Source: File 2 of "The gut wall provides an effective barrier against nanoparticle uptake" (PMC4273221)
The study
The authors keep the explanted small intestine of female Wistar rats alive in a perfusion chamber, with recirculating artificial blood plasma through the vessels and slow buffer flow through the lumen. They put fluorescent polystyrene particles into the lumen as a bolus and measure them in luminal, vascular and lymph samples.

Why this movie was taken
Gut motility was varied with noradrenaline, and the movement of the gut was documented by video alongside luminal pressure records. Here the plasma contained noradrenaline and a further constant supply (54.9 µg per hour) was given from minute 40. The gut had received 200 nm particles in the lumen and was filmed after 270 min of perfusion. It is a single ordinary colour view from a miniature digital camera on the chamber lid; no colour is described as a marker. A companion movie shows another gut condition, after 120 min. Frame interval, playback speed and scale are not stated, and no clock is printed in the two frames seen.

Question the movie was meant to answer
How much, and in what way, does the explanted gut move under a constant noradrenaline supply?

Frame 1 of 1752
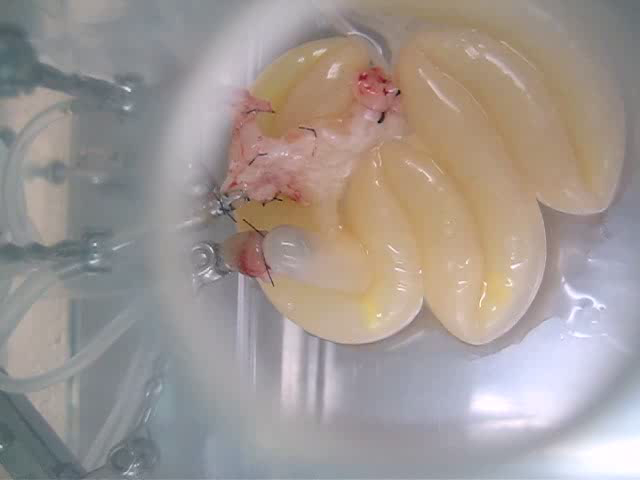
This is a rat small intestine kept alive outside the body, its loops fanned around a mesenteric root where ligatures secure tissue and, probably, the vascular connections. Artificial plasma feeds the wall through the vessels while buffer flows slowly through the lumen. In the normal gut, interstitial cells of Cajal pace slow waves through the smooth muscle, and enteric neurons decide which waves become contractions: circular muscle narrows the tube, longitudinal muscle shortens it. Noradrenaline, the sympathetic transmitter, usually quiets this by reducing acetylcholine release from enteric neurons and relaxing the muscle through adrenergic receptors. The movie asks how much movement remains under constant supply, which matters because motility mixes and propels luminal particles.

At this moment the loops are full and smoothly rounded, with no deep constriction ring, consistent with relaxed muscle holding fluid, although one frame cannot distinguish inhibition from a pause between contractions. The pale wall fits perfusion without red cells, with blood-tinged tissue only around the tied root and the ligated bowel end. The tube just beyond that ligature is more translucent, probably because clear buffer fills it. Deeper-tinted patches at two loop bends may be luminal content, perhaps bile-stained; they cannot be read as particles.

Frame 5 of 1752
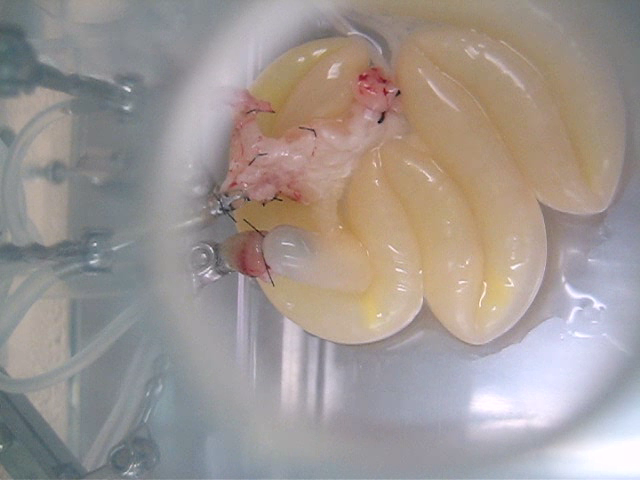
The gut wall did not visibly move over these four frames. Every loop keeps its width and curvature, no constriction ring has formed, and the tinted patches still sit at the same two bends, so neither muscle layer has detectably narrowed or shortened the tube and the contents have not visibly shifted. The finer wall detail is image compression settling, not a change in tone or perfusion.

This fits muscle relaxed under noradrenaline but is weak evidence for it. In the rat small intestine, slow waves typically recur every two seconds or so, and with the frame interval unstated, four frames may cover only a fraction of one cycle. A normally active gut could look just as still for so short a time. Only quiet lasting many cycles would point to noradrenergic inhibition, and even that could also come from muscle failing after 270 min outside the body.

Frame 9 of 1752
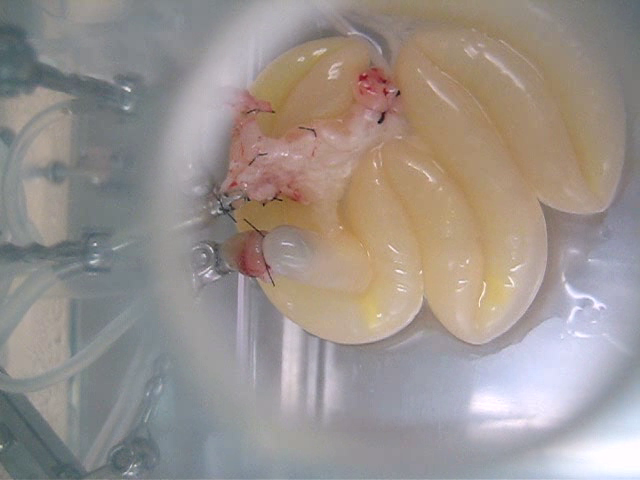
The gut wall is barely moving, but it is probably not motionless. Along the loop with the larger tinted bend, the outer wall near the neighbouring loop eases outward while the bend itself draws in, each by only about one percent of the limb's width or less, which is too little to see as a contraction. No constriction ring forms and the tinted contents stay at the same two bends. The moist surface agrees: a brisk contraction would tilt the wall and reshape the glints on it, and those glints hold their form.

So small and smooth a change would fit a slow part of a longer wall cycle as well as a gut at rest. Interstitial cells of Cajal could still be pacing the muscle electrically, with noradrenaline probably keeping most depolarisations from producing strong contractions, but the camera cannot see electrical activity. Nine frames remain too short a sample to separate sustained inhibition from a brief pause or from failing muscle.

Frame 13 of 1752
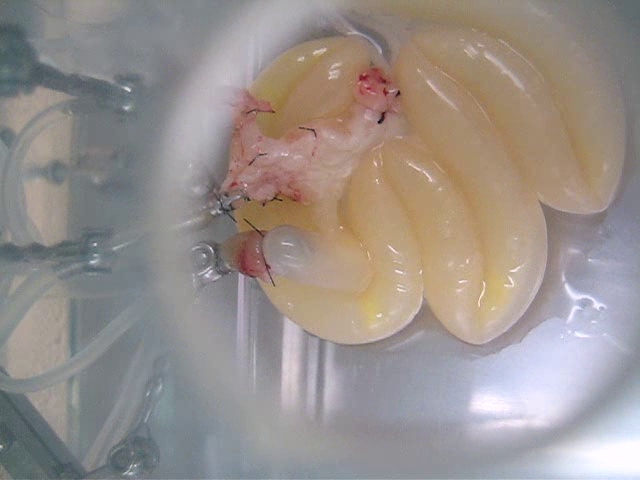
The gut wall keeps its calibre, crease and curvature to the eye, and the slight easing seen in the last frames has slowed. Over all the frames so far the outer wall of the limb carrying the larger tinted patch has moved by less than two percent of the limb's width, so neither circular nor longitudinal muscle has produced a contraction worth the name. The patch keeps its place and extent: if it is luminal content, nothing is mixing or propelling it fast enough to show here, and the slow luminal buffer flow has not visibly displaced it either.

Thirteen frames cannot establish quiet. A wall that takes a few dozen frames to complete one movement would look almost still over so few. Noradrenergic inhibition would predict the small excursion, but so would a short gap between contractions or muscle failing late in perfusion.

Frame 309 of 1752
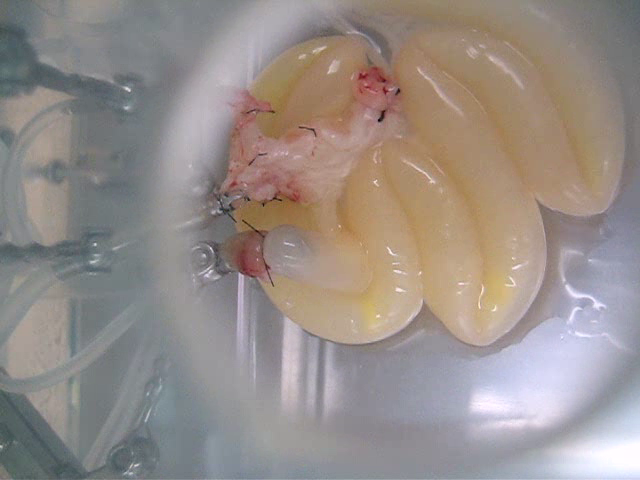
The gut wall is moving rhythmically, although shallowly. The outer limb of the loop with the larger tinted bend narrows and re-expands about once every 50 frames, six times in this interval, while the chamber and its tubing stay fixed. The first inward swing follows soon after frame 13 and moves the wall by about four percent of the limb's width. The crease beside it moves less or out of step, so the limb's calibre changes, which points to shallow circular-muscle contraction rather than the loop merely sliding.

The movement reaches the bend side of this limb first and the part next to the neighbouring loop about ten frames later, over roughly one and a half limb widths. Such a delay suggests a travelling ripple and is harder to get from a pump pulse, which should reach the wall nearly everywhere at once, though rocking combined with swelling could imitate it.

No ring closes the lumen, and the two tinted patches keep their bends, so the ripple gives no visible net transport. In mouse intestine, contractions at slow-wave frequency persist when nerves are blocked (PMC7817771). Noradrenaline probably leaves a similar muscle-driven rhythm here while restraining the neural excitation that would deepen it. Active muscle also argues against complete late failure.

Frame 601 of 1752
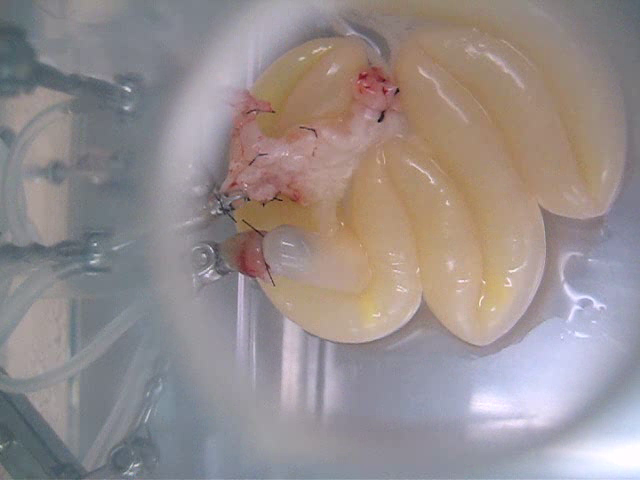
The gut wall keeps its rhythm of about one shallow cycle per 50 frames, and slower changes of shape now ride on it. The bend with the smaller tinted patch draws inward by about four percent of a limb's width between roughly frames 480 and 550 and stays drawn in, although slightly relaxed, at frame 601. The tip of the loop farthest from the ligated end does the opposite, swinging inward near frame 450 and outward again by frame 601. The ligated end and the chamber do not follow, so the gut itself is changing shape.

Opposite movements in different loops fit fluid passing from one loop to another, or a slow rise of muscle tone in one stretch while another yields. On the loop with the larger tinted bend, the glints merge and re-form as the ripple tilts the wall. Repeated narrowing at this steady pace fits weak contractions driven by slow waves, with noradrenaline probably holding back the enteric excitation needed for stronger ones. Pump pulses would not readily explain the slower opposite shifts.

No ring closes the lumen, and the tinted contents remain at the same bends, so the movement still produces little net transport.

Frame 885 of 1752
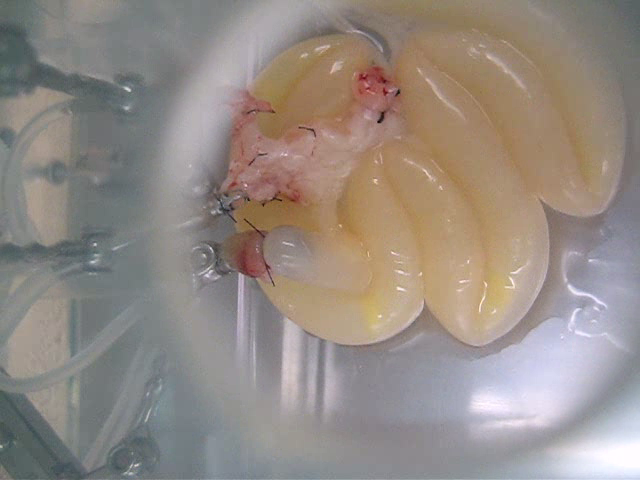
The gut redistributes its filling while the shallow rhythm continues. The bend with the smaller tinted patch swings back out to its earlier position and a little beyond by about frame 770. The free wall of the loop with the larger tinted bend bulges outward by about five percent of the limb's width, most of it between frames 760 and 850, and the loop above the mesenteric root also sits farther out. The loop farthest from the ligated end meanwhile draws in. Some loops swelling while another shrinks fits fluid moving between them better than steady inflow or wall oedema, which should enlarge all of them. Muscle relaxed by noradrenaline would yield easily to such shifts.

The ripple still recurs about every 50 frames on the larger-patch limb, then almost pauses there around frame 885 while the smaller-patch bend and the farthest loop keep moving. A pump driving all loops equally should not stop in one alone, so this favours muscle activity that varies from loop to loop.

Both tinted patches remain at their bends. If they are luminal content, this weak movement is still not carrying it visibly along the gut.

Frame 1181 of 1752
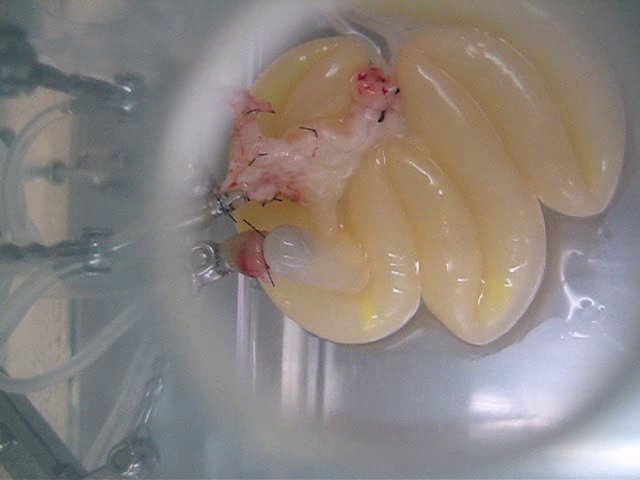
The gut is at its most active here, though still without a closing ring. The bend with the smaller tinted patch makes three swings between about frames 890 and 1035, each reaching slightly farther out. It then draws in by about six percent of a limb's width within roughly 40 frames, its largest single movement so far, and rocks out and in once more before frame 1181. The free walls of both tinted bends end closer to the mesenteric root, undoing the earlier swelling. This fits a bout of stronger muscle contraction that empties the bend a little, or fluid released quickly into the next loop, but the view of one wall cannot separate circular narrowing from longitudinal shortening.

The regular ripple persists on the larger-patch limb, again about once per 50 frames, with the bend side still leading the part next to the neighbouring loop. Glints change little within a dozen frames simply because that is about a quarter of a cycle.

Waxing and waning against a constant noradrenaline supply suggests that inhibition lowers, but does not abolish, the chance that a slow wave produces a visible contraction. Both tinted patches remain at their bends, so even this bout gives no visible net transport.

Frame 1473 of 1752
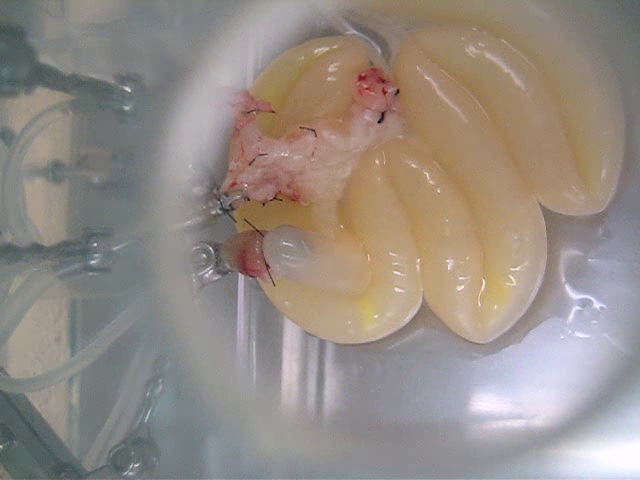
The gut wall returns to its ordinary shallow rhythm. The larger-patch limb narrows and re-expands five to six more times, about once per 50 frames, and at much the same depth as before, so the activity has neither strengthened nor died out. The smaller-patch bend draws slightly farther in and stays there from about frame 1270 to 1350, then eases outward. That slow inward hold could be a modest rise in muscle tone or a partly emptied bend; because it reverses, it is not progressive shortening. The larger bend's tip has drawn in a little by frame 1473.

The local changes of the glints, with the long one near the mesenteric root breaking into beads and the crease glint lengthening, show that the wall surface has retilted. They need no deep contraction, and no ring appears.

Both tinted patches remain at their bends, so this movement still transports little. A rhythm that keeps its pace late in perfusion shows that the wall is probably still contractile, which makes complete muscle failure unlikely. Partial failure adding to noradrenergic inhibition remains possible, and recovery after noradrenaline withdrawal, or a contractile agonist, would test it.

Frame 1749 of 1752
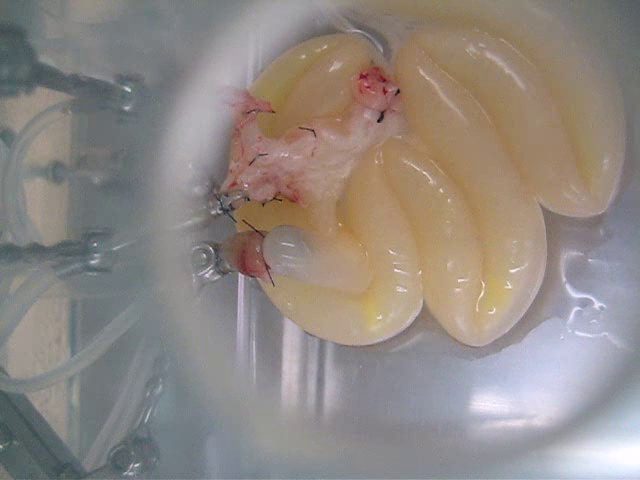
The gut ends with the largest slow movement of the recording. From about frame 1510 to 1680 the tip of the larger tinted bend moves outward by about a tenth of a limb's width, then gives back part of it. The smaller tinted bend also eases out, by about four percent, while the ligated end stays in place. The loop could be filling, its longitudinal muscle could be lengthening as tone falls, or it could be sliding outward on the wet floor. The partial return argues against one-way oedema, but the view does not settle the rest.

The shallow rhythm continues on the larger-patch limb, about once per 50 frames to the end, and becomes weaker on the smaller-patch bend and the farthest loop. No loop forms a constriction ring, and both tinted patches remain at their bends, with no clear net transport.

Across the recording this gut is never truly still: regular shallow contractions and slow exchanges of shape persist, but they stay small. Noradrenaline probably restrains the strong coordinated contractions rather than silencing the muscle. Luminal pressure records and an untreated gut of similar perfusion age would test this.

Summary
This isolated rat intestine receives plasma through its vessels and buffer through its lumen. In such gut, interstitial cells of Cajal pace the smooth muscle, enteric neurons excite it, and noradrenaline usually restrains both neurons and muscle.

The loops stay full and rounded, with no closing ring in any frame examined, but the wall is never truly still. From the first swing after frame 13 to the end, the limb with the larger tinted bend narrows and re-expands about once every 52 frames. The rhythmic part is about two percent of the limb's width, and with slower changes its calibre varies by four to five percent. Chamber and tubing do not share the rhythm. Slower shifts ride on it: the smaller tinted bend draws in around frames 480–550, swells again by about 770, swings widely and draws in near 1035–1070, and is held in around 1270–1350. The larger bend's tip moves out by about a tenth of a limb's width at 1510–1680. The tinted patches, possibly bile-stained content, keep to their bends. The muscle is therefore probably restrained but active.

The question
Largely answered for amount and form; the cause is not. This gut shows a continuous shallow rhythm plus slow, reversible shifts of whole bends, without lumen-closing contractions or visible net transport of the tinted content. The opening 13 frames look quiet because they cover only about a quarter of a cycle.

In the companion gut, filmed at 120 min with strong peristalsis, the loops are thinner and scalloped, and the outer walls move about twice as far in the same fast range, at a slightly quicker rhythm (about 43–48 frames). The lower motility here fits noradrenergic inhibition, but the two guts also differ in perfusion age and filling, so the movies alone cannot assign the cause. Frame interval is unstated. At ordinary video rates of 25–30 frames per second, 52 frames would be about two seconds, or 29–35 cycles per minute, near the 24–26 slow waves per minute recorded in the intestine of normal and sham-operated rats (PMC4096531).

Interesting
1. The rhythm survives constant noradrenaline and seems to travel: the bend side of the limb leads by about ten frames over one and a half limb widths. In mouse intestine, contractions at slow-wave frequency persist when nerves are blocked (PMC7817771), so noradrenaline may remove neural reinforcement and leave a muscle-driven ripple. I am sure of the rhythm and fairly sure it is muscular; a pump pulse should reach the wall almost at once, but rocking with swelling could imitate a delay. Pump and pressure records, then tetrodotoxin, would test this.

2. Loops shift in opposite directions. Between frames 601 and 885 both tinted bends swell while the farthest loop draws in, and the ripple nearly pauses on one limb while others move. Fluid exchanged between loops, or tone varying from place to place, would explain this. Confidence is high in the shifts, low in the cause. Mapping calibre and length along every loop with pressure would separate them.

3. Tinted material stays at two bends throughout. If luminal, weak mixing may leave poorly flushed pockets where particles linger; it could instead be stained mucus or wall. Confidence is high that it stays, low about its nature. A luminal dye pulse, followed by sectioning the bends, would test this and show whether particles accumulate there.

